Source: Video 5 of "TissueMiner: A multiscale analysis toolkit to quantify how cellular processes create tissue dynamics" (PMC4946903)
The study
The authors present software that stores and analyses segmented, tracked cells from long time-lapse movies of epithelia. They demonstrate it on the developing Drosophila pupal wing, comparing vein and inter-vein regions.

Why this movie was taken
It shows one cell property, elongation, mapped onto every segmented cell of a pupal wing. The study's flies carry knock-in Ecad::GFP, which outlines the cells (greyscale), and were kept at 25°C; wings are described as wild type. Colour is computed, not a fluorescent marker: each cell is filled according to the norm (magnitude) of its elongation, from black/dark blue (0) through green, yellow and red to purple (1). Colour gives no information on the direction of elongation. Uncoloured grey areas carry no elongation value. Single panel, colour key at right. The red clock runs from 0.0 to 16.9 h over 201 frames, about 5 min apart. The clock is movie time; the pupal age at 0.0 h is not printed. No scale bar is visible.

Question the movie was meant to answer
How is the magnitude of cell elongation distributed across the wing, and does this pattern change over time?

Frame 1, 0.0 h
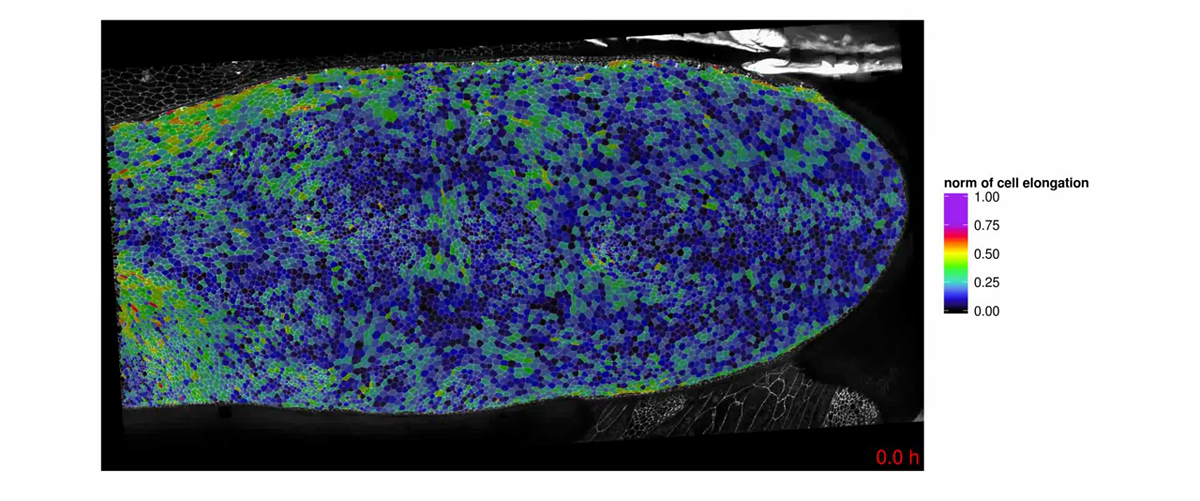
The Drosophila pupal wing blade is an epithelial sheet whose cells are held together by E-cadherin junctions. Ecad::GFP traces those junctions, so each cell's apical shape can be measured. The proximal side faces the hinge and the rounded end is the distal tip. A companion video of this same wing dates the start to 15 h after puparium formation. In earlier studies of pupal wings, the hinge then contracts and pulls on a blade whose margin is tethered to the overlying cuticle by extracellular matrix containing Dumpy. That tension accounts for only part of the proximal-distal cell stretch: neighbour exchanges oriented along the anterior-posterior axis, probably driven by the cells themselves, add to it before exchanges turn proximal-distal and relax the cells (PMC4574473). Elongation magnitude therefore mixes passive and active deformation, and is not a measure of force.

At the start, the blade is mostly unstretched: most cells score below about 0.25, with weakly elongated cells scattered among near-isotropic ones. The exceptions are two proximal regions near the hinge and thin stretches of margin, where many cells reach 0.3–0.5 and a few go higher. Shape anisotropy is thus already regional, perhaps from local hinge or margin mechanics. Some large, rounded cells with near-zero elongation are probably preparing to divide, but one frame cannot show this. The question is whether elongation spreads through the blade, and whether it persists.

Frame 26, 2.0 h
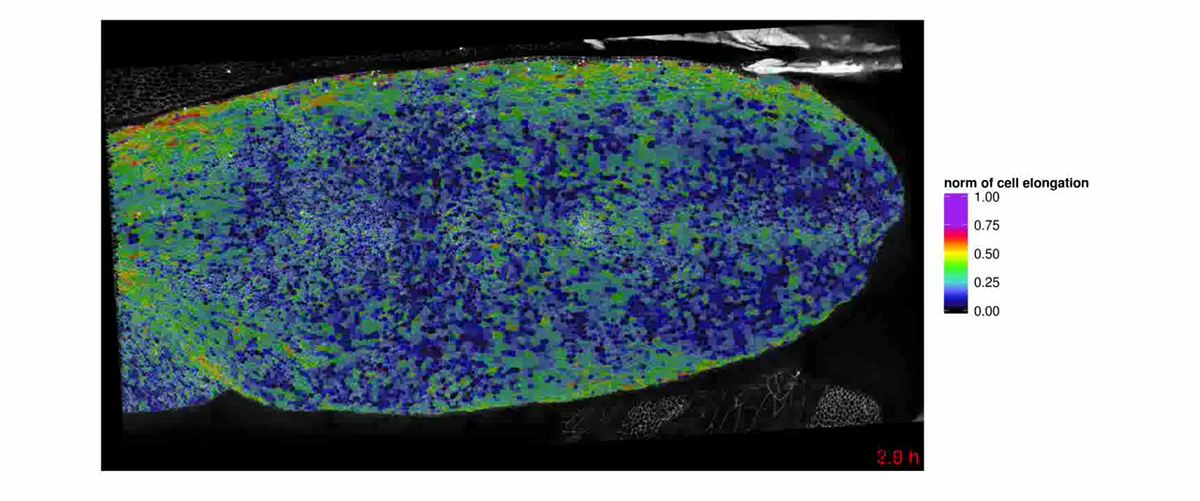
The wing epithelium is dividing as its cells begin to stretch. Many cells, especially toward the hinge, have given way to visibly smaller ones since 0.0 h, and the study's division map of this same wing assigns roughly a third of the blade to daughter cells by now. Elongation builds first at the hinge end and along the anterior and posterior margins, where the thin rim of stretched cells has widened inward into bands mostly around 0.25–0.5. Much of the central and distal blade remains below 0.25. Loading through the tissue's boundary could produce this, but the study's rearrangement map already shows neighbour exchanges mainly along the anterior-posterior axis, which in other wild-type wings accompany active proximal-distal stretching (PMC4574473). Hinge pull is therefore not the only candidate.

From about 0.9 h the posterior margin near the hinge folds into a notch. By 2.0 h a line of elongated cells runs into it, while cells proximal to it have become less elongated. The posterior-distal margin dims and blurs, so its apparent flattening is probably partly tissue leaving the focal plane.

Near the tip, a faint proximal-distal streak of elongated cells emerges after about 1.6 h, between the presumptive veins L3 and L4.

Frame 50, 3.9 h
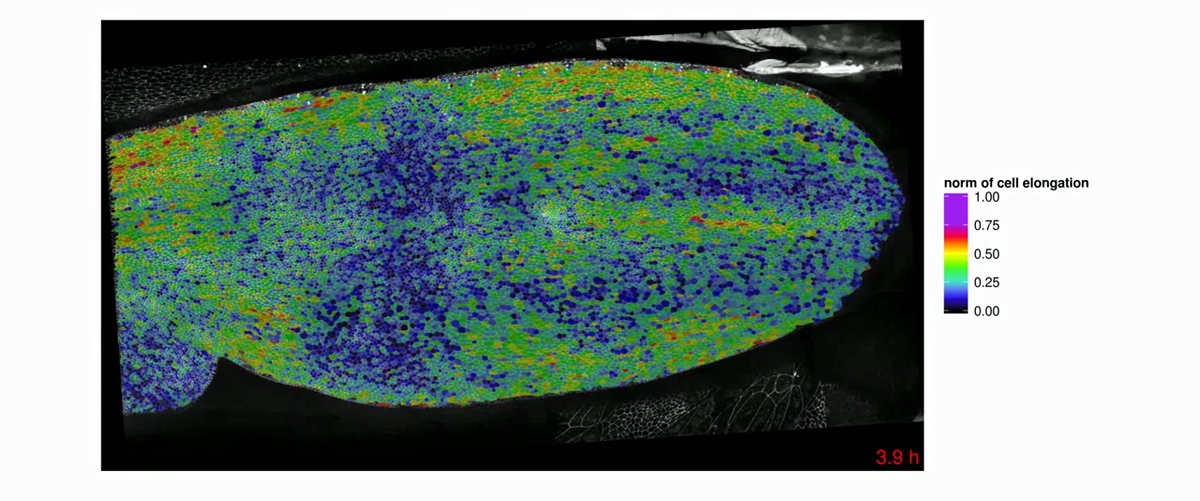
Stretch is now reaching the interior of the blade, where about half the tissue scores above 0.25. Both marginal bands have broadened inward, and many of their cells measure 0.3–0.5. The streak near the distal midline has strengthened steadily and now includes cells above 0.5. It lies in the intervein between presumptive L3 and L4, where other work found a stripe of Dumpy-containing matrix attaching blade to cuticle (PMC4574473), so local anchorage may concentrate strain there. Division continues alongside: by the study's division map, about two thirds of this blade now consists of daughter cells. The distal tip hardly moves while the posterior notch deepens, which fits a pull from the hinge against a tethered margin.

The load is not absorbed evenly. Just distal to the notch, the line of stretched cells has become a patch reaching 0.5–0.6, yet the lobe proximal to it stays weakly elongated, perhaps because its newly rounded edge is less loaded. A transverse band near the hinge-blade boundary, just proximal to the presumptive veins, also stays low. The study's axis map shows short, still roughly proximal-distal axes there, so its cells seem to stretch little rather than turn their axis. Large round cells in its posterior part have not yet divided and are probably nearing mitosis.

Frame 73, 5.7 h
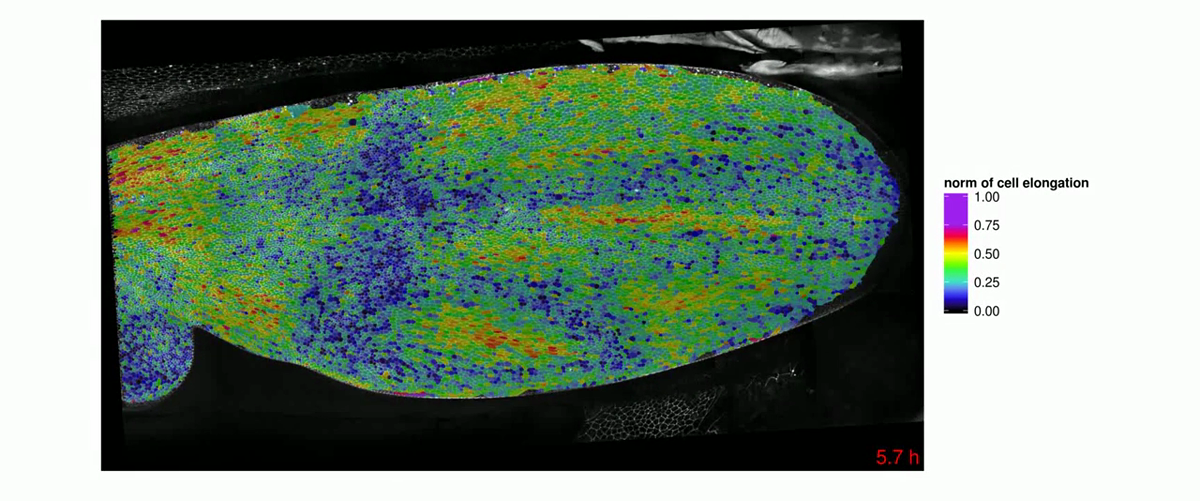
Stretch in the blade is now concentrating in separate intervein domains. The strip between presumptive L3 and L4 has lengthened proximally, with many cells at 0.5–0.6. From about 4.5 h, a patch behind presumptive L5 has also strengthened to 0.5 or more, with another patch in the distal tissue posterior to L4 and a smaller one between L4 and L5. Presumptive L4 and L5 cells score lower than the tissue beside them (L5 near 0.22 against 0.29), so vein and intervein cells already respond differently, perhaps through local stiffness, attachment or rearrangement. The study's rearrangement map still shows exchanges mostly along the anterior-posterior axis, so they are not yet relaxing this stretch. Intervein cells are also starting a second division.

At the hinge end, cells are also more stretched, many above 0.5 anteriorly and just distal to the notch. The notch has moved proximally while the tip shifts only slightly, so the tissue between them is still being drawn out, consistent with continued hinge contraction.

The cross-band of weakly elongated cells near the hinge-blade boundary persists but has narrowed, and the proximal lobe stays low. The band's cells may accommodate the pull by rearranging instead of stretching.

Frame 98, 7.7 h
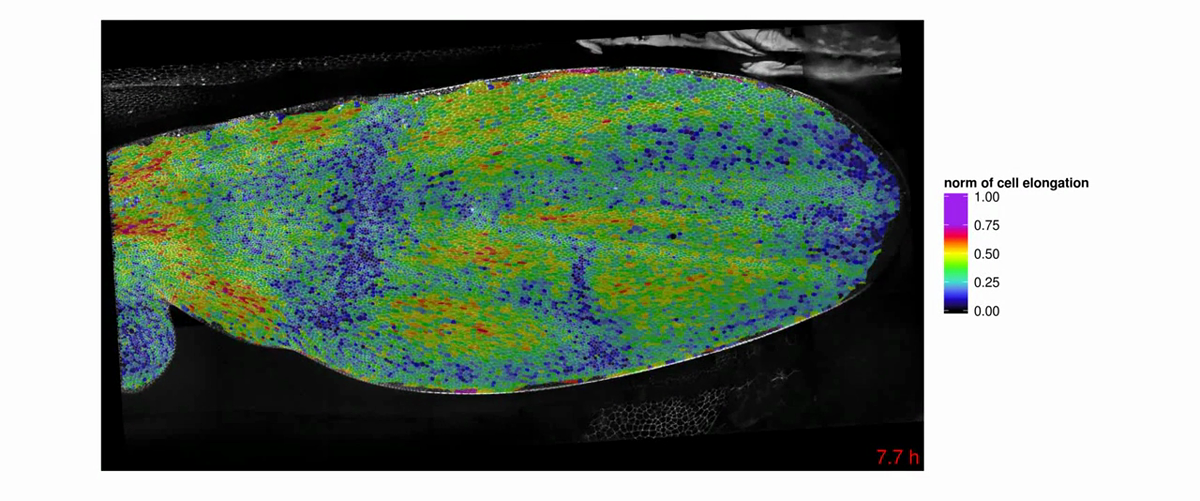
The blade has just passed its peak of elongation. The proportion of tissue above 0.25 levelled off near 70% at about 6.5–7 h, close to the peak reported in other wild-type wings (PMC4574473). The mid-blade is still filling in, with most cells at 0.3–0.45, but the distal half is already declining and the strip between L3 and L4 has fewer cells above 0.5, fading at its distal end. The study's rearrangement map shows exchanges in the distal blade turning from anterior-posterior to proximal-distal, which would relax these cells. Divisions are tailing off in its division map, so they are a weaker explanation.

From about 6.4 h, a narrow transverse line of near-isotropic cells forms between the presumptive L4–L5 intervein and the stretched patch distal to it, and it is distinct by 7.1 h. Its place and orientation match the future posterior crossvein. Its cells score near 0.13 while both neighbours exceed 0.35.

The notch keeps moving proximally and the tip barely shifts, consistent with continued hinge contraction against a held margin. The low band near the hinge-blade boundary is carried the same way with the tissue that composes it, and narrows further. Cells at the distal tip and in the proximal lobe remain weakly stretched.

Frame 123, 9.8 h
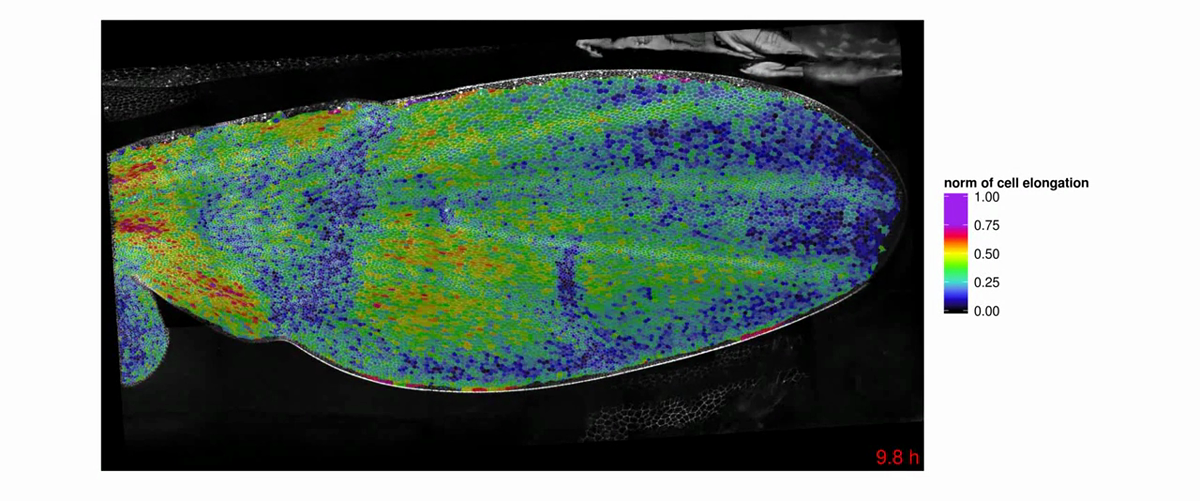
The blade has passed into net relaxation, starting distally, even as proximal tissue keeps moving toward the hinge. Weakly elongated cells below about 0.25 now fill much of the distal intervein tissue and spread along the posterior margin. The patch distal to the presumed posterior crossvein fades gradually, while the tissue proximal to it still holds many cells near 0.4–0.5. The study's rearrangement map of this wing now shows mostly proximal-distal exchanges across the blade, which relieve cell stretch while the tissue goes on elongating. Division has all but ended in its division map, so rearrangement is the likeliest cause.

Longitudinal lines of small, mildly elongated cells now stand out against this relaxed background distally. Their course matches L2, L3 and L4 as tracked in this wing. L3 and L4 hold about 0.3–0.38 as their flanks relax, whereas L5 still does not rise above its surroundings. The presumed crossvein stays near 0.1, sharply below both flanks.

Hinge-end cells remain above 0.5 in places, and the notch and the low band at the hinge-blade boundary still shift proximally, so the pull there has probably not ended.

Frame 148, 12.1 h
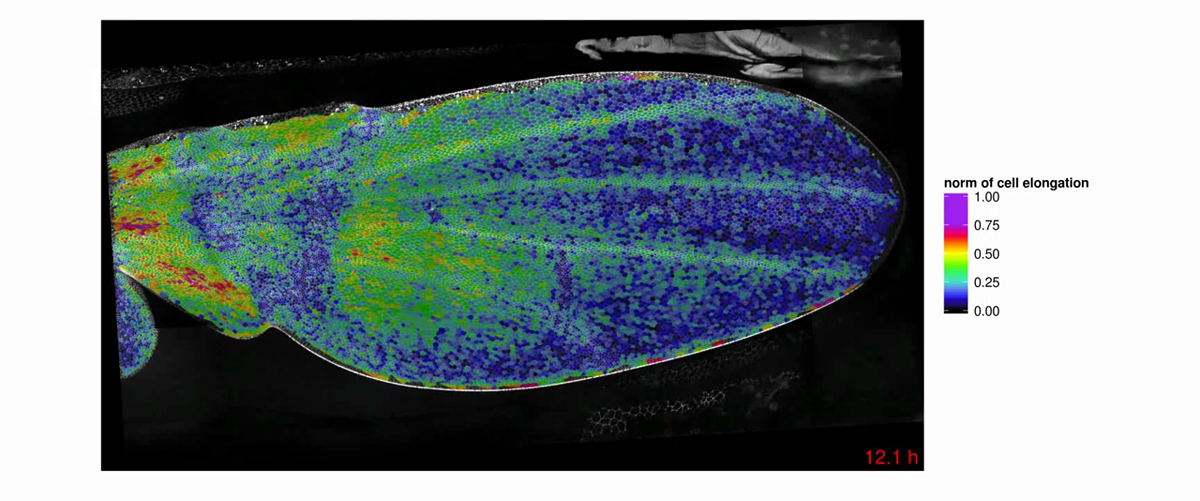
The blade is relaxing in a distal-to-proximal wave. Distal intervein cells now mostly score below 0.25, many near zero, while the stretched patch proximal to the presumed posterior crossvein fades from its distal side and keeps 0.4–0.5 cells mainly near the hinge. The study's rearrangement map still shows proximal-distal exchanges, concentrated in the mid and proximal blade, which fits relaxation by rearrangement; in other pupal wing studies junction remodelling also makes packing more hexagonal.

Presumptive L2, L3 and L4 relax more slowly. L3 and L4 still hold about 0.25–0.3 while their flanks fall to 0.14–0.19, so vein cells probably resist rounding up through their own junctions or packing. The presumed crossvein loses contrast only because the tissue around it relaxes. Its small cells remain near 0.1, so they stay almost isotropic rather than elongating along the crossvein.

Hinge cells stay strongly stretched, and the low band at the hinge-blade boundary still drifts proximally. The rearrangement map keeps anterior-posterior exchanges near it. A second posterior indentation at this boundary, faint at 9.8 h, deepens, with a bulge proximal to it, suggesting continued hinge contraction.

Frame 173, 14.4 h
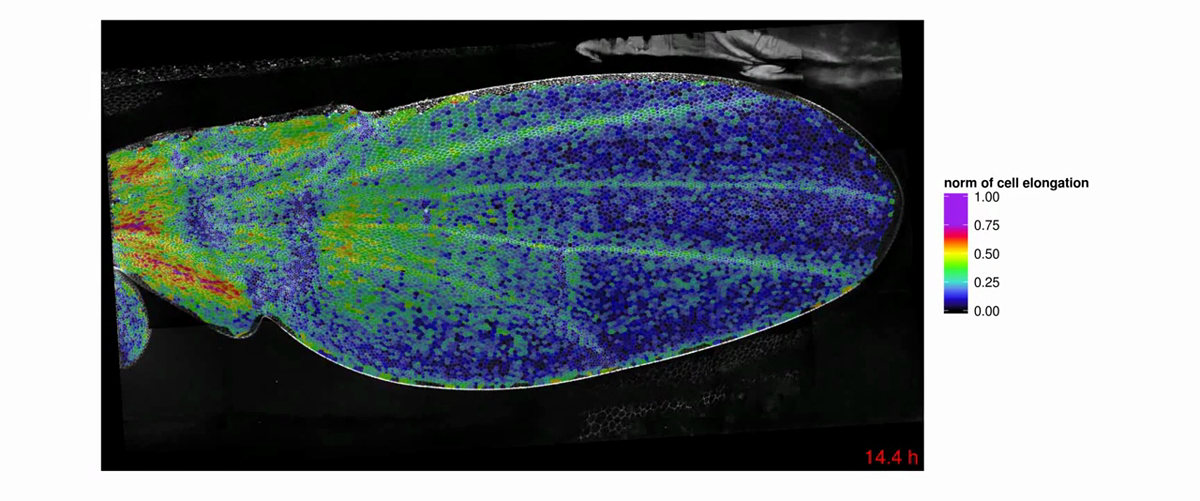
The relaxation wave has nearly reached the hinge, and shape differences in the blade now follow presumptive cell fate more than regional stretch. The patch just distal to the hinge has shrunk steadily, where some cells remain near 0.5, while intervein cells elsewhere continue to round up.

As this background fades, a diagonal line of mildly elongated cells emerges along presumptive L5. It was lower than its flanks during peak stretch and now lies slightly above them, near 0.26 against 0.22, because it relaxes more slowly. The presumed posterior crossvein behaves differently. Its small, E-cadherin-rich cells stay near 0.1–0.15, and from about 13.8 h a column of larger cells along their distal side stands out at about 0.25. Crossvein cells therefore remain nearly isotropic, while their distal neighbours keep some elongation, perhaps because the crossvein locally resists deformation.

Posterior hinge cells stay around 0.5–0.75 in their core, so hinge deformation has not been relieved. The notch has moved proximally almost as far as in the previous interval, but the low band at the hinge-blade boundary moves more slowly and the tip is nearly fixed. Large-scale flow is slowing, though hinge contraction has probably not stopped.

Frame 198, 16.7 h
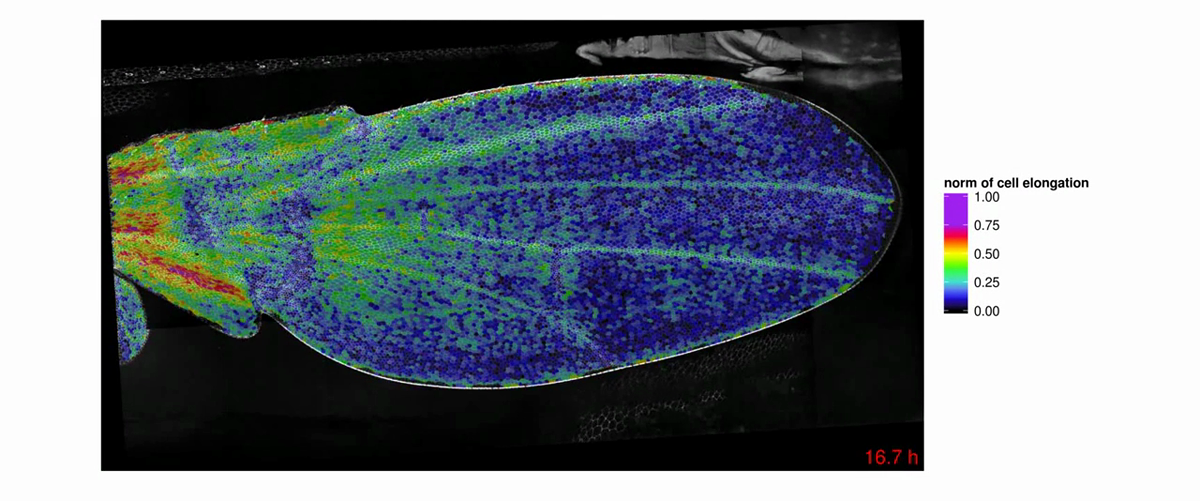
The blade has nearly settled: distal intervein cells stay mostly below 0.25 with little further change, so relaxation there has reached a plateau. The last stretched patch, just distal to the hinge, is still softening. Its cells above 0.5 have almost disappeared, leaving mostly 0.3–0.45, which suggests that rearrangement or remodelling continues there at a low rate. The notch and tip hardly move, while the patch's proximal edge and the low band creep toward the hinge. Large-scale flow has therefore almost stopped, with a little local drift remaining.

Hinge cells do not relax with the blade. Many remain at 0.5–0.75, and the anterior, middle and posterior streaks show no sustained rise or fall, so contraction, constraint or slow remodelling probably keeps them stretched.

Presumptive L3 and L4 hold about 0.2–0.25 against flanks near 0.15, and L5 remains visible. The veins have themselves relaxed, but they have settled above their neighbours, which supports locally maintained vein-cell shape. The presumed posterior crossvein is still a thin line of small, nearly isotropic cells with a mildly elongated column on its distal side. The flickering high values along the margin partly reflect unstable segmentation of edge cells, so they are not evidence of renewed stretch.

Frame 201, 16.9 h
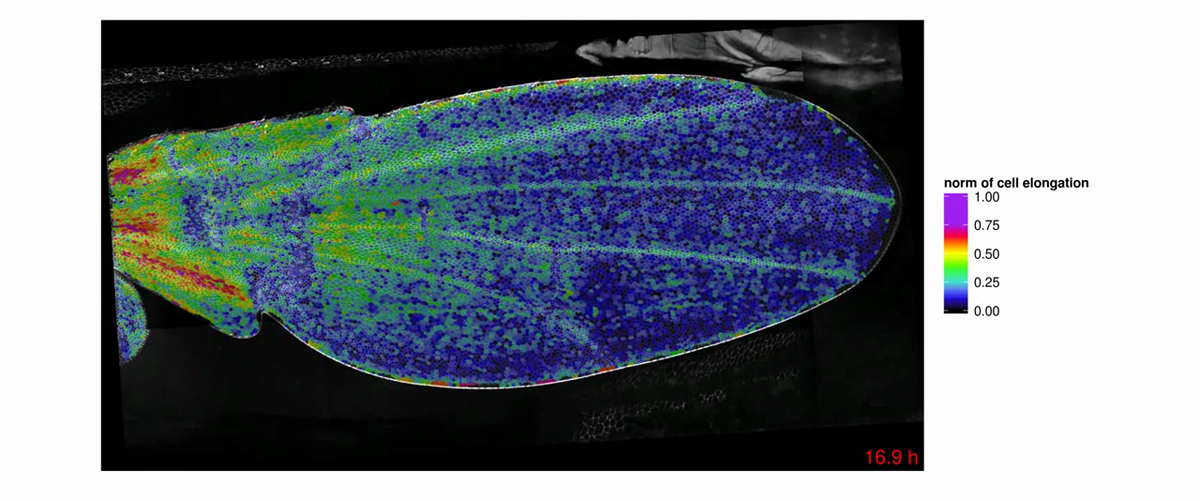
The wing shows no real change over these last 10–15 minutes, so the blade ends the movie in a shape plateau. Distal intervein cells remain mostly below 0.25 and look compactly polygonal, and many individual cells keep much the same value from frame to frame. Any remaining remodelling is therefore too slow to see over this interval. A few isolated high values in the blade and along the margin come and go within single frames, so they are probably segmentation errors.

The final pattern has three parts: strongly stretched hinge cells, many at 0.5–0.75; a proximal blade patch still around 0.3–0.45; and a relaxed distal blade crossed by presumptive longitudinal veins near 0.2–0.25. The low band at the hinge-blade boundary separates the first two. Over the whole movie, elongation rose from the edges and hinge end, peaked at about 7 h, then fell from distal to proximal. The rise probably combines hinge pull with active anterior-posterior rearrangement, and the fall probably comes from proximal-distal rearrangement. Forces were not measured here.

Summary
The pupal wing blade is an epithelial sheet joined by E-cadherin junctions. In earlier studies, hinge contraction pulls it against a margin tethered to the cuticle; cells stretch, partly through this tension and partly through active anterior-posterior neighbour exchange, then relax as exchanges turn proximal-distal (PMC4574473). This movie fits that account but shows only magnitude. The study's companion maps of the same wing, which starts at 15 h after puparium formation, supply axis, divisions and rearrangements.

At 0.0 h, most blade cells scored below 0.25, with higher values near the hinge and margin. Cells then divided widely while stretch spread inward from the margins; a posterior notch moved toward the hinge and the tip barely shifted. By 5.7 h, intervein domains reached 0.5–0.6. Elongation peaked at about 6.5–7 h, as exchanges began turning proximal-distal in the distal blade and divisions tailed off. By 9.8 h, distal intervein cells were relaxing although proximal tissue still moved hingeward. Relaxation then progressed proximally, leaving presumptive L2–L5 slightly above their surroundings. Flow slowed gradually, and by 16.7–16.9 h the distal blade was at a plateau. Hinge cells stayed strongly elongated, many at 0.5–0.75.

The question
Elongation is regionally patterned, and the pattern changes strongly. It is low across most of the blade at 0.0 h, high along the margins at 3.9 h, and widespread near 7 h, when about 70% of the measured tissue exceeds 0.25. At 9.8 h the distal blade is relaxing while the proximal-posterior blade remains stretched. At 14.4 and 16.9 h, a three-part pattern remains: a stretched hinge, a moderately stretched proximal blade, and a relaxed distal blade crossed by presumptive veins near 0.2–0.25. The movie answers the question clearly for magnitude in this wing. Alone it leaves open the axis of elongation, its cause and the variation between wings; edge values are unreliable because margin segmentation flickers and part of the distal margin dims.

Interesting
1. Vein types differ. Presumptive L4 and L5 score below their flanks during peak stretch and slightly above them later, because they relax more slowly. The presumed posterior crossvein stays nearly isotropic, about 0.1–0.15, between neighbours above 0.35 at the peak; later a column of cells on its distal side keeps mild elongation. The patterns are clear; the mechanism is a guess. Crossvein cells may be stiffer or shielded from load. Compare junction recoil after laser cuts in crossvein, L4 and intervein, and map elongation in *crossveinless* mutants.

2. A band of weakly elongated cells near the hinge-blade boundary persists from 3.9 h and drifts hingeward between stretched regions. Following patches of tissue suggests that largely the same tissue forms it. The axis map shows no turn of axis at 3.9 h, and the rearrangement map keeps anterior-posterior exchanges near it at 7.7–12.1 h after much of the blade's have turned. It may accommodate contraction by rearranging rather than stretching. Track its individual cells and measure exchanges and tissue strain within the band.

3. Hinge cells stay elongated while the blade relaxes, suggesting lasting contraction or slower remodelling. The difference is clear, its cause uncertain. Compare recoil after laser cuts in hinge and blade late in the movie, and E-cadherin turnover by photobleaching; weak recoil with slow turnover would favour slow remodelling.

